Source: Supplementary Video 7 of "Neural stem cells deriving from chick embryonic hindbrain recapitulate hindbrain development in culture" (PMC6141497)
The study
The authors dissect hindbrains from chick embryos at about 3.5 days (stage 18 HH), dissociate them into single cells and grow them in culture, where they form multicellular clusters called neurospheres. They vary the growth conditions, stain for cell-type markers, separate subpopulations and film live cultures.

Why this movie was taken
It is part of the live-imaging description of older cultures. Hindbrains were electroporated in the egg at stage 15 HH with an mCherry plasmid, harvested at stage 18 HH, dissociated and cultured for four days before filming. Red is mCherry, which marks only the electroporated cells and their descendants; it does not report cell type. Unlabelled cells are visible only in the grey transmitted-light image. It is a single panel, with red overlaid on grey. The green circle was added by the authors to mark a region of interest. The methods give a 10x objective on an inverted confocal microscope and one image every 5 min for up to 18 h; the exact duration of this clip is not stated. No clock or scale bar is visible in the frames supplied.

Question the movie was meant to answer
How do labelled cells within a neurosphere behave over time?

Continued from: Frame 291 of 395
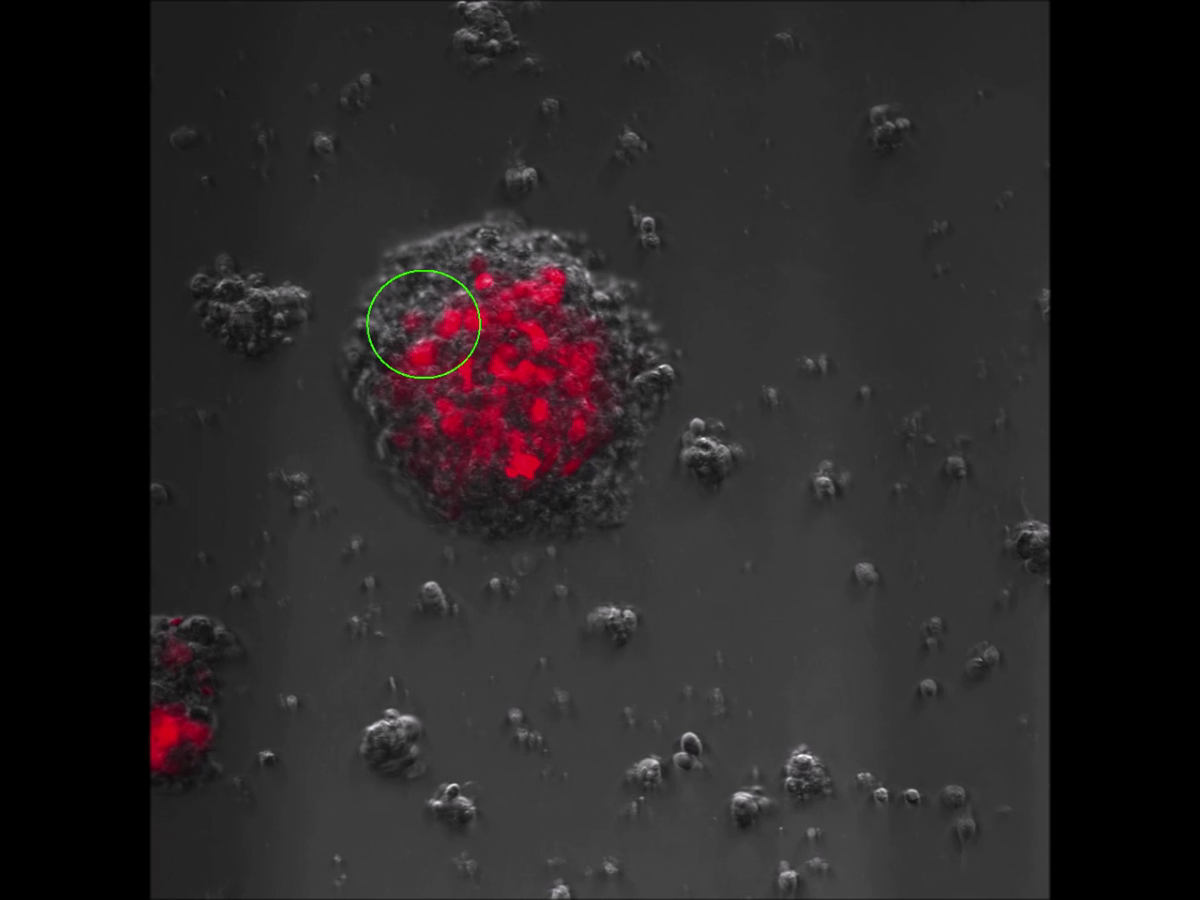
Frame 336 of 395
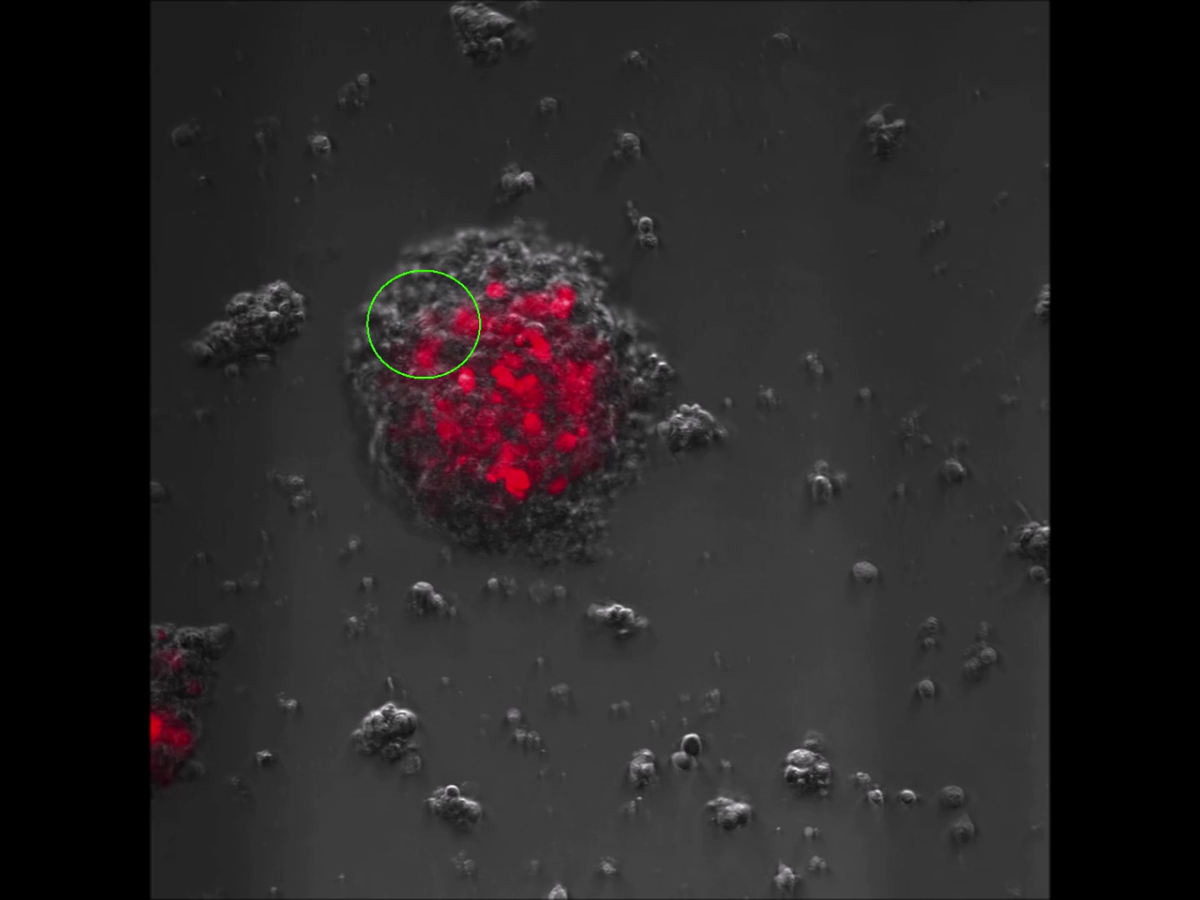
The neurosphere appears to be recruiting cells on the flank opposite the large neighbour. The small cluster already at the rim now lies flatter against it and is harder to tell apart, as expected if cadherin contacts spread and tissue tension smooths the boundary. A second unlabelled cluster closes its gap steadily and is touching, or nearly touching, the rim by the end. Earlier tethers failed, so this contact may too. The large neighbour changes shape and pivots quickly near the end without bridging the gap.

The neurosphere keeps turning in the same sense while shifting bodily, mostly late and well beyond debris drift; mCherry cells at one rim and the bright group opposite again diverge sideways. In the circle, labelled cells fade and sit nearer the labelled interior, probably through rotation and sinking, which further weakens outward migration. Just inside the circle's inner edge, a streak of mCherry becomes a distinct rounded cell. Mitotic rounding is possible, but no division is visible; emergence into focus fits equally well.

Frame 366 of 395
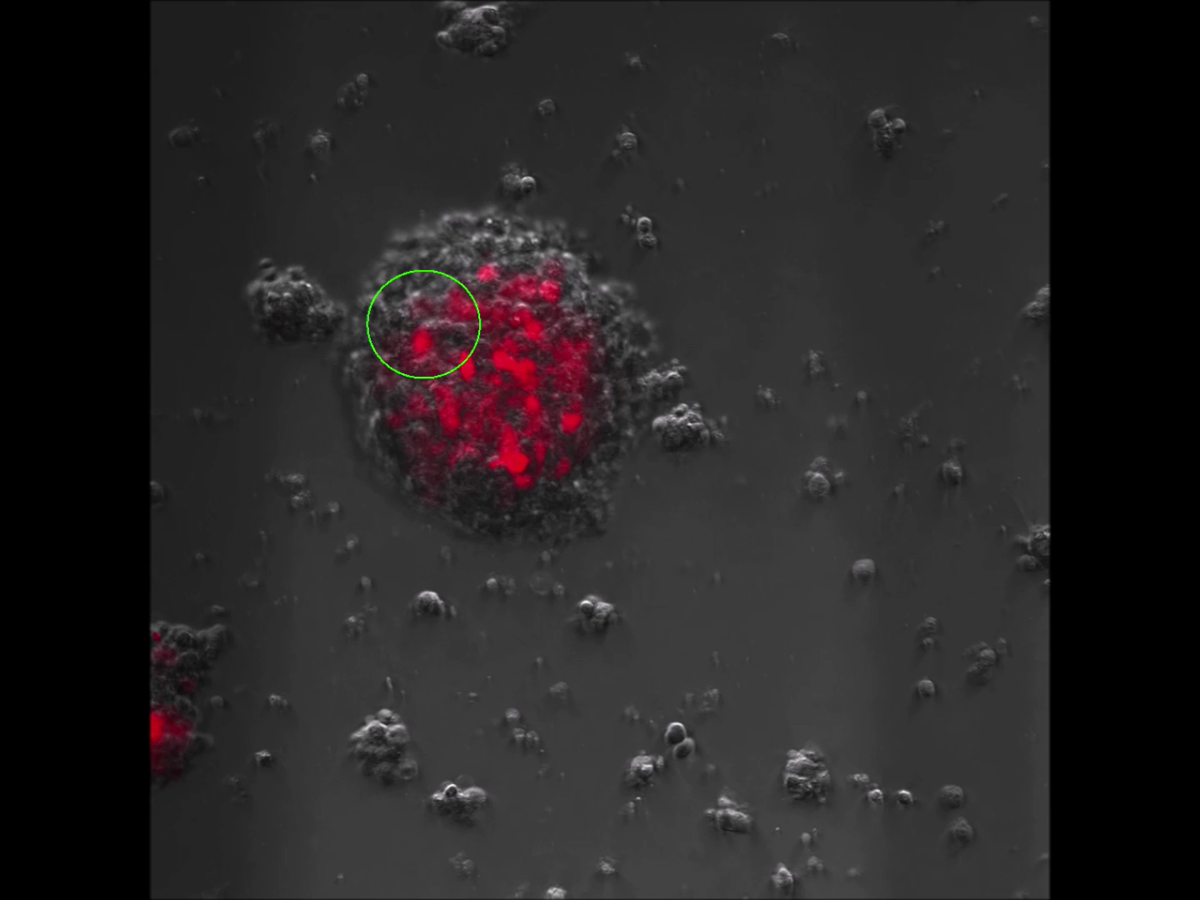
The large unlabelled neighbour makes another approach to the neurosphere. It first pivots until its long side faces the rim, then gathers into a rounder body and extends a short lobe that nearly reaches the rim by the end. Its cells probably coordinate traction with actomyosin contraction, but two earlier tethers failed and no fusion is visible.

Opposite it, the small cluster I described as flattening into the rim again stands out as a lobed bump, so incorporation there is incomplete. The second cluster remains beside it without clearly merging.

The neurosphere reverses its motion. For the first third it still turns in the earlier sense, by about 3°. It then turns back by about 6° while the whole body shifts by about one cell diameter back toward where it came from, with debris nearly still. Labelled cells at one rim now swing toward the large neighbour, the direction opposite to before, while the bright group opposite does not. A back-and-forth motion fits rocking or rolling on the dish, or a shift in the balance of traction, better than steady one-way rotation.

In the circle, one mCherry cell becomes brighter and rounder without travelling outward, probably by coming into focus. The cell that rounded just inside the circle elongates again without visible daughters, which weakens mitotic rounding as the explanation.

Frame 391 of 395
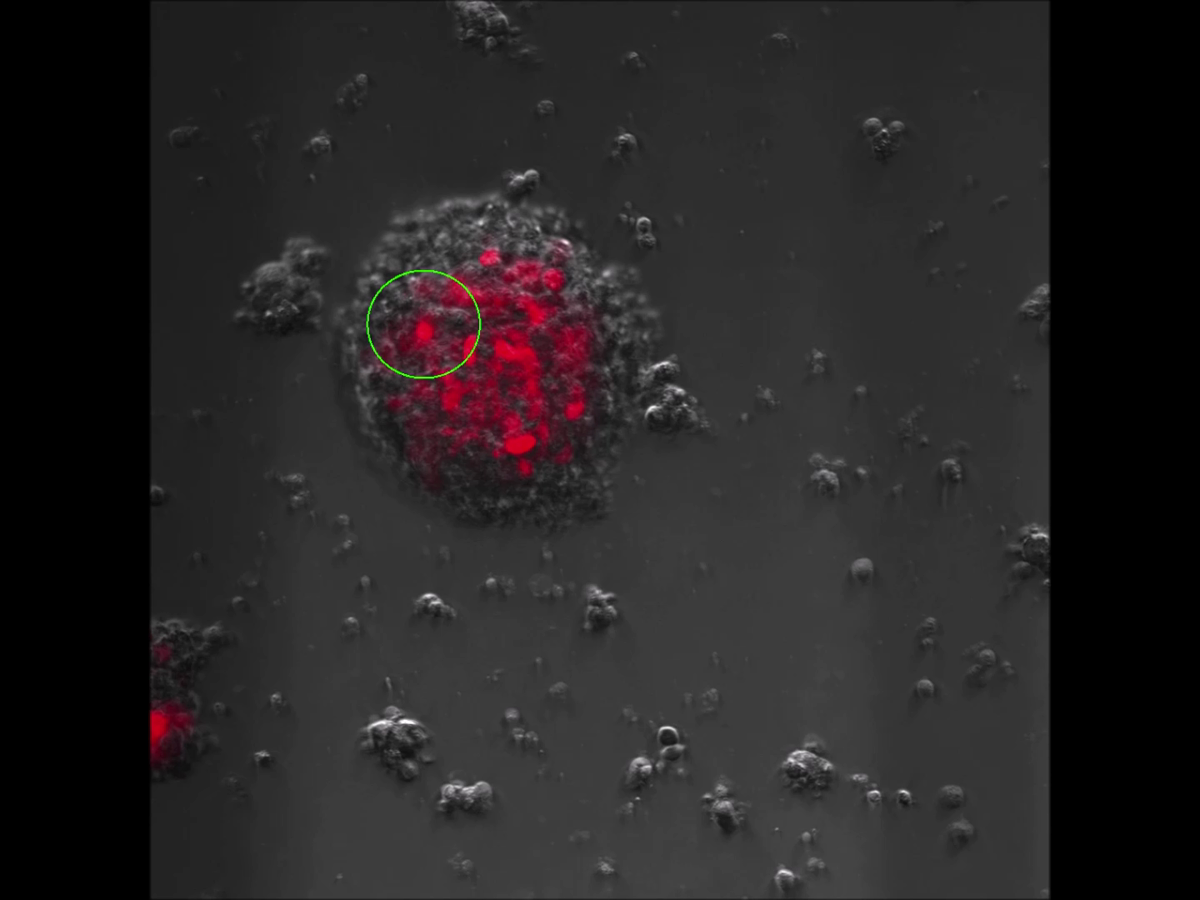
The neurosphere moves as one body in this last stretch. The circled mCherry cell, the labelled cells near the opposite rims and the bright interior group all shift the same way by similar amounts while nearby debris barely moves, so the rotation is no longer evident. Traction by cells at its base probably drives this, though rolling could contribute. The move brings the rim up against a small unlabelled cluster in its path.

The large neighbour fails a third time. It stretches its lobe toward the rim, quickly retracts and rounds up, then puts out lobes elsewhere as the gap widens. Opposite it, the two small clusters draw together beside the rim, apparently joining each other more readily than the neurosphere.

The bright interior group smooths into an oval, probably through local compaction or a change of focal depth. In the circle, the labelled cell travels with its surroundings, without visible division or escape. The mCherry domain thus remains largely interior: its cells rearrange locally, but the film shows no sustained outward migration.

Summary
Dissociated hindbrain cells rebuild a cohesive but fluid tissue: cells exchange neighbours locally while adhesion, probably cadherin-based, and actomyosin tension hold the neurosphere together. The clip holds each image for five frames (the first for ten), so its 395 frames contain 78 images. At one image per 5 min that is about 6.4 h, and one frame is about one minute.

At frame 1, mCherry cells form a patchy interior domain inside a mostly unlabelled rim, and that layout persists to frame 391. By frame 81 the circled labelled cells resolve into a chain reaching into the rim. It shifts along the border around frame 176 and breaks up by frame 246; its outermost cell fades from then to frame 336. The neurosphere turns by roughly 20° in one sense between frames 131 and 346, with a pause near 211, then turns partly back by frame 376 and moves bodily to frame 391. A large unlabelled neighbour is attached for about 35–40 min around frames 186–221, then detaches; it touches again briefly near frame 261 and approaches once more by frame 371. Small clusters gather on the opposite flank without clear incorporation. Visible mCherry falls by about 30% between frames 131 and 391. The loss is patchy, with the brightest groups holding, so sinking or covering explains it better than uniform bleaching.

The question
The movie answers the question partly. Labelled cells stay mostly interior, rearrange locally in contact with one another, and are carried by movements of the whole cluster. Once drift and rotation are removed, the outermost circled cell moves less than about one cell diameter outward by frame 246, then slightly inward as it fades. The second circled cell, distinct from frame 246, keeps its place to frame 391. I saw no sustained outward migration and no unambiguous division, death or escape. One focal plane and mCherry's silence on cell type leave true paths, lineage and identity unresolved.

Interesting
1. The large neighbour repeatedly reaches toward the neurosphere and retracts (frames 186–246, 246–291, 366–391). In the same study's movie 5, two touching aggregates fuse, and single neural progenitors elsewhere adhere irreversibly after about 5 s of contact (PMC3367915), so a tether lost after half an hour is notable. It could mean weak adhesion, or active repulsion such as Eph–ephrin signalling. The retractions are clear; the cause is a guess. Test by blocking cadherins or Eph receptors and scoring how long contacts last.

2. Opposite sides of the neurosphere move in opposing directions (frames 211–246, 291–336), then the turn reverses (frames 351–376). This could be collective rotation driven by traction, but the reversal makes rocking or rolling a serious alternative. The turning in this plane is clear; the driver is not. Test with nuclear tracking in three dimensions, with and without myosin inhibition.

3. The mostly unlabelled rim persists although cells rearrange (frames 1–391), and the labelled interior looks mosaic. In the same study's movie 6, mCherry cells begin scattered and end in compact cores with unlabelled cells around or beside them, which favours sorting or compaction over clonal growth alone. Optical depth could still exaggerate the pattern. Its cause remains open. Test with multicolour clonal labelling, full z-stacks, and staining for progenitor and neuronal markers after filming.

